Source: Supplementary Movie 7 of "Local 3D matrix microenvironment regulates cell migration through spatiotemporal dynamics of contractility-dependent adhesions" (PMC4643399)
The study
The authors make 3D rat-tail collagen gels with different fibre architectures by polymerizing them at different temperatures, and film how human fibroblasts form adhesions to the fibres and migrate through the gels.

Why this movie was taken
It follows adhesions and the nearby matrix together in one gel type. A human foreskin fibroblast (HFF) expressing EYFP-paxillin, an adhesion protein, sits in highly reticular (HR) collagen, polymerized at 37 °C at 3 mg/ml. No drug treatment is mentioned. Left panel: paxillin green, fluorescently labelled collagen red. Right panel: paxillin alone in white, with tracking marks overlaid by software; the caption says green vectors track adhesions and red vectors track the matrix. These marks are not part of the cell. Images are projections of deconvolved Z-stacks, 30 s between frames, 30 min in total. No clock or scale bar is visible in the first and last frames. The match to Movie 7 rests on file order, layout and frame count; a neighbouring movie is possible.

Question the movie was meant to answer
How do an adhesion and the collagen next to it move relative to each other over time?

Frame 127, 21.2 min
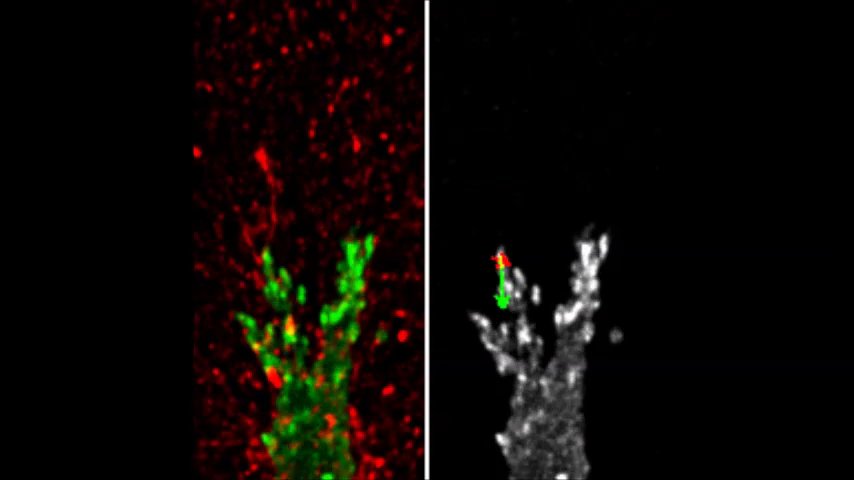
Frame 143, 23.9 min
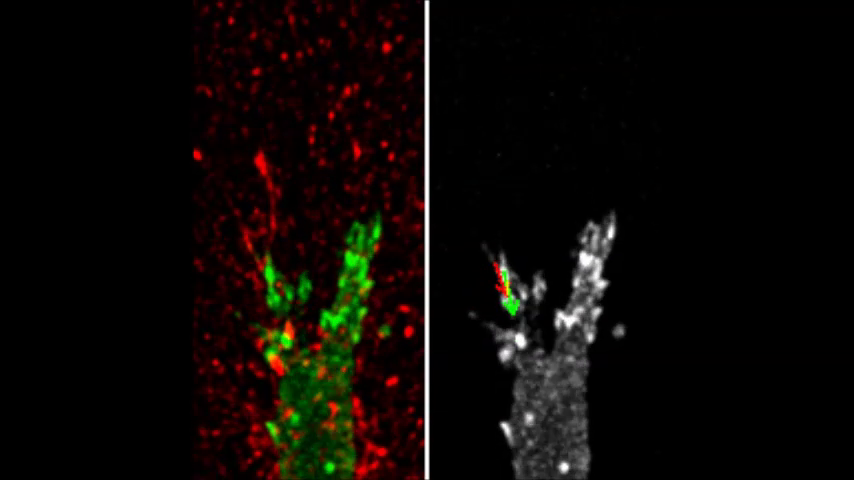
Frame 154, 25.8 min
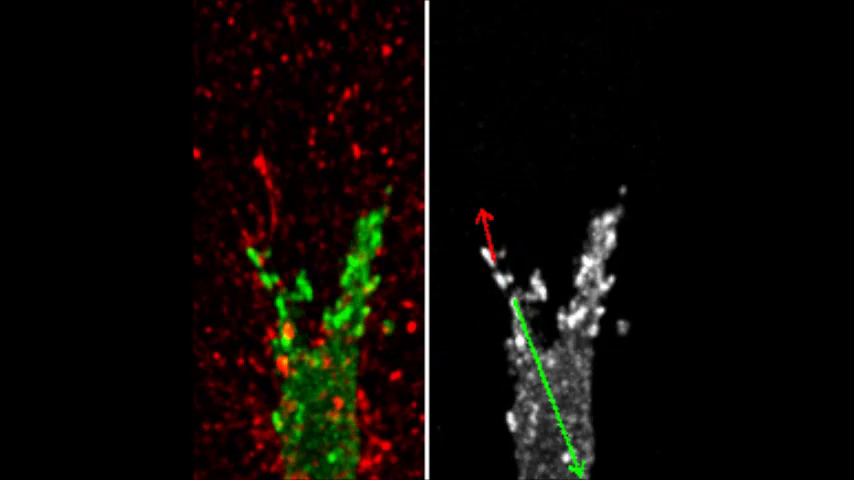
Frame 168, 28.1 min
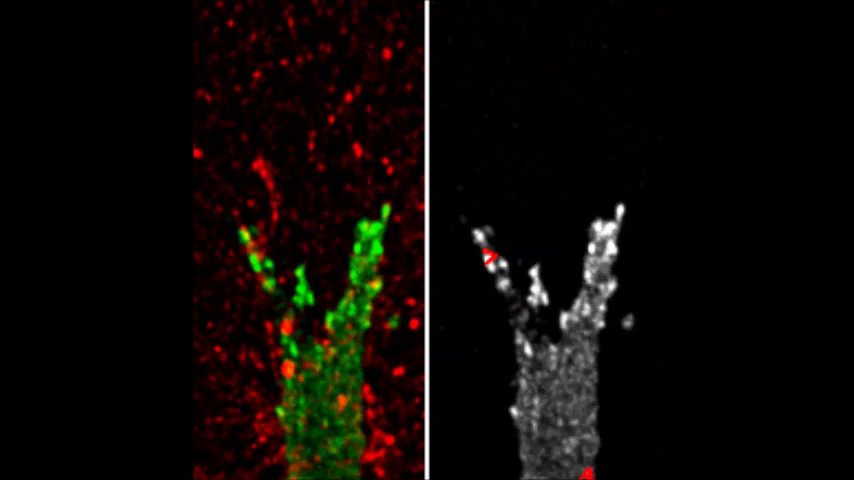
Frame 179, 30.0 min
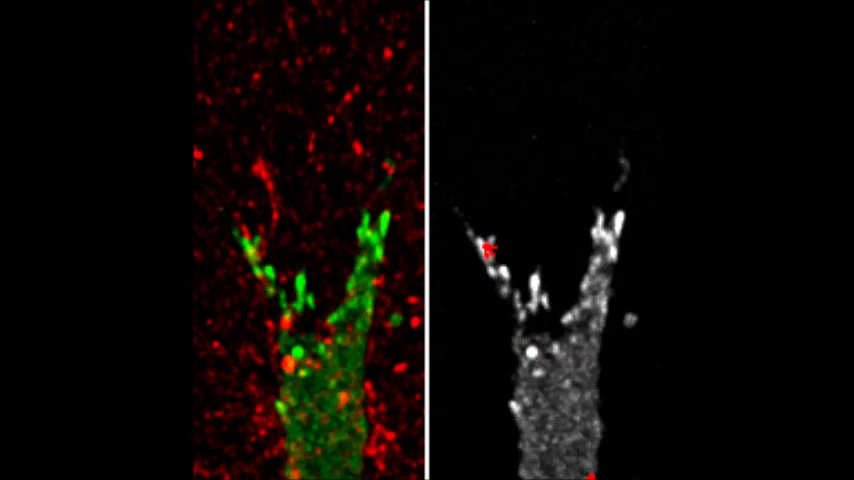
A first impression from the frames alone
A slipping adhesion was carrying load: its collagen springs forward as it breaks up. Seen: the tracked adhesion retreats faster than the collagen beside it from about 18 to 23 min, then splits and fades. From about 24.8 min the adjacent collagen reverses and recovers much of its retreat by about 26.5 min, while collagen farther ahead does not reverse. Known: adhesion failure can release stretched fibres. Inference: relative motion between adhesion and matrix does not mean the link is mechanically idle, so comparing velocities alone could class a loaded, slipping clutch as uncoupled. The local recoil also suggests that the mesh stores strain in only part of its connected network.

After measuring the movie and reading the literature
Collagen springs forward as a slipping adhesion fails
In one fibroblast, a collagen junction that had been dragged toward the cell sprang back most of the way within about two minutes as the adhesion slipping past it gave way, which suggests local tension was released; the paper's own supplementary graph already contains this reversal.

What could not be tested comes first: force. There is no tension sensor, no cutting and no faster imaging, and the sharp event was seen once, in one cell.

The fibroblast drags soft, reticular collagen toward itself. On its left, an adhesion retreats faster than the collagen junction beside it. When that adhesion fails, the junction, drawn 11.4 px toward the cell, goes back 10.1 px, mostly within three 30 s intervals. Large reversals of pulled collagen occur in 16 of 314 windows around this time and in 0 of 1,621 elsewhere; the windows overlap and the 16 come from only 6 features, one probably a tracking error.

It is mostly local. The return fades along the curved fibre from 9 px to near zero, while beads ahead only stall. A few features do not fit: one inside the Y moves the other way, and some reversing spots lie off the fibre axis.

The adhesion front sat at the junction until u54. One image later it lay behind, with the paxillin strand whole; the strand split at u56. That would fit failure on the collagen side, but this is inference. A push by a new protrusion is disfavoured because its paxillin moved rearward meanwhile; a push without paxillin is untested.

Movie 6 shows the same cell for longer. As the left adhesions withdraw, the same fibre moves back over about 15 min with no left protrusion left to push it. This supports stored tension in general. It does not support the finer claims: the adhesion front left before the fibre turned, and mesh on both sides also returned. So collagen leading paxillin, and strain confined near one fibre, each stand at 1 of 2 events. In Movie 8, a second cell in stiffer gel, a similar rule found 21 of 2,481 returning windows with no clear adhesion failure in the region viewed, so I could not show absence where it should be absent.

The first reader's observation is therefore confirmed; that the slipping adhesion was carrying load is likely but unproved. The authors' account already leans that way: tugging, elastic fibres pulled beyond what bonds withstand, and a two-spring model. Supplementary Figure 5a,c plots this reversal, from about 1.3 to 0.4 um. The nearest outside paper, PMC6414652, reports matrix recoil on adhesion failure at the trailing edge, including in collagen; PMC11217342 links adhesion sliding to a prior traction rise. Little remains as new beyond a one-event timing detail.

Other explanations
1. Push or pull by the new left protrusion (0.1). For: new paxillin at u53, before the reversal. Against: its centroid moves rearward (252.4 to 255.5 px, u54-56) as the junction goes forward; the later return needs no left protrusion. Actin was not imaged, so a push without paxillin is untested.
2. Stage drift or focus shift (0.04). For: projections hide depth. Against: right beads do not reverse; the change is graded over 3 images.
3. Feature swap (0.03). Against: junction NCC about 0.9 or higher, and reversal visible in the kymograph.
4. Collagen strand rupture (0.03). For: a faint linking strand dims at u55-57. Against: a break ahead of the junction should let it go toward the cell.

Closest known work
PMC6414652 (opened, passages; nearest): stretched fibres recoil suddenly on adhesion failure, also in 3D rat-tail collagen. Same principle. Differs: trailing-edge rupture with cell translocation and residual paxillin puncta on the matrix, not slip of one leading-edge adhesion.
PMC4643399 (source, opened): plots this event.
PMC11217342 (opened, passages): adhesion sliding preceded by rising traction, then disassembly; induced by optogenetic KANK1, not slip on 3D collagen fibres.
PMC5458120, PMC6345402 (search abstracts only): motor-clutch models.
Left as new: the reading that collagen turned one image before paxillin split, 1 of 2 events, and the graded decay along one fibre, 1 of 2 events.

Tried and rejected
Drift as cause (rejected). Push by new protrusion (disfavoured). Large-patch tracking replaced by forward-backward checked small patches. Bleaching: panel green mean steady at 12.1-14.0. My earlier claims that strain is confined to one connected fibre, and that collagen leads paxillin, were narrowed to event 1 after event 2 failed both. My earlier statement that right-hand beads barely changed in Movie 6 rests on a median; single beads there scatter widely and near ones returned. A smaller, stricter test of event 1 in Movie 6 gave weaker group medians (-0.5 px near the fibre, range -2.9 to 3.2), though it is the same data at lower zoom. Movie 8 as a clean negative control failed. Eight literature searches were made; two returned mostly unrelated friction papers.

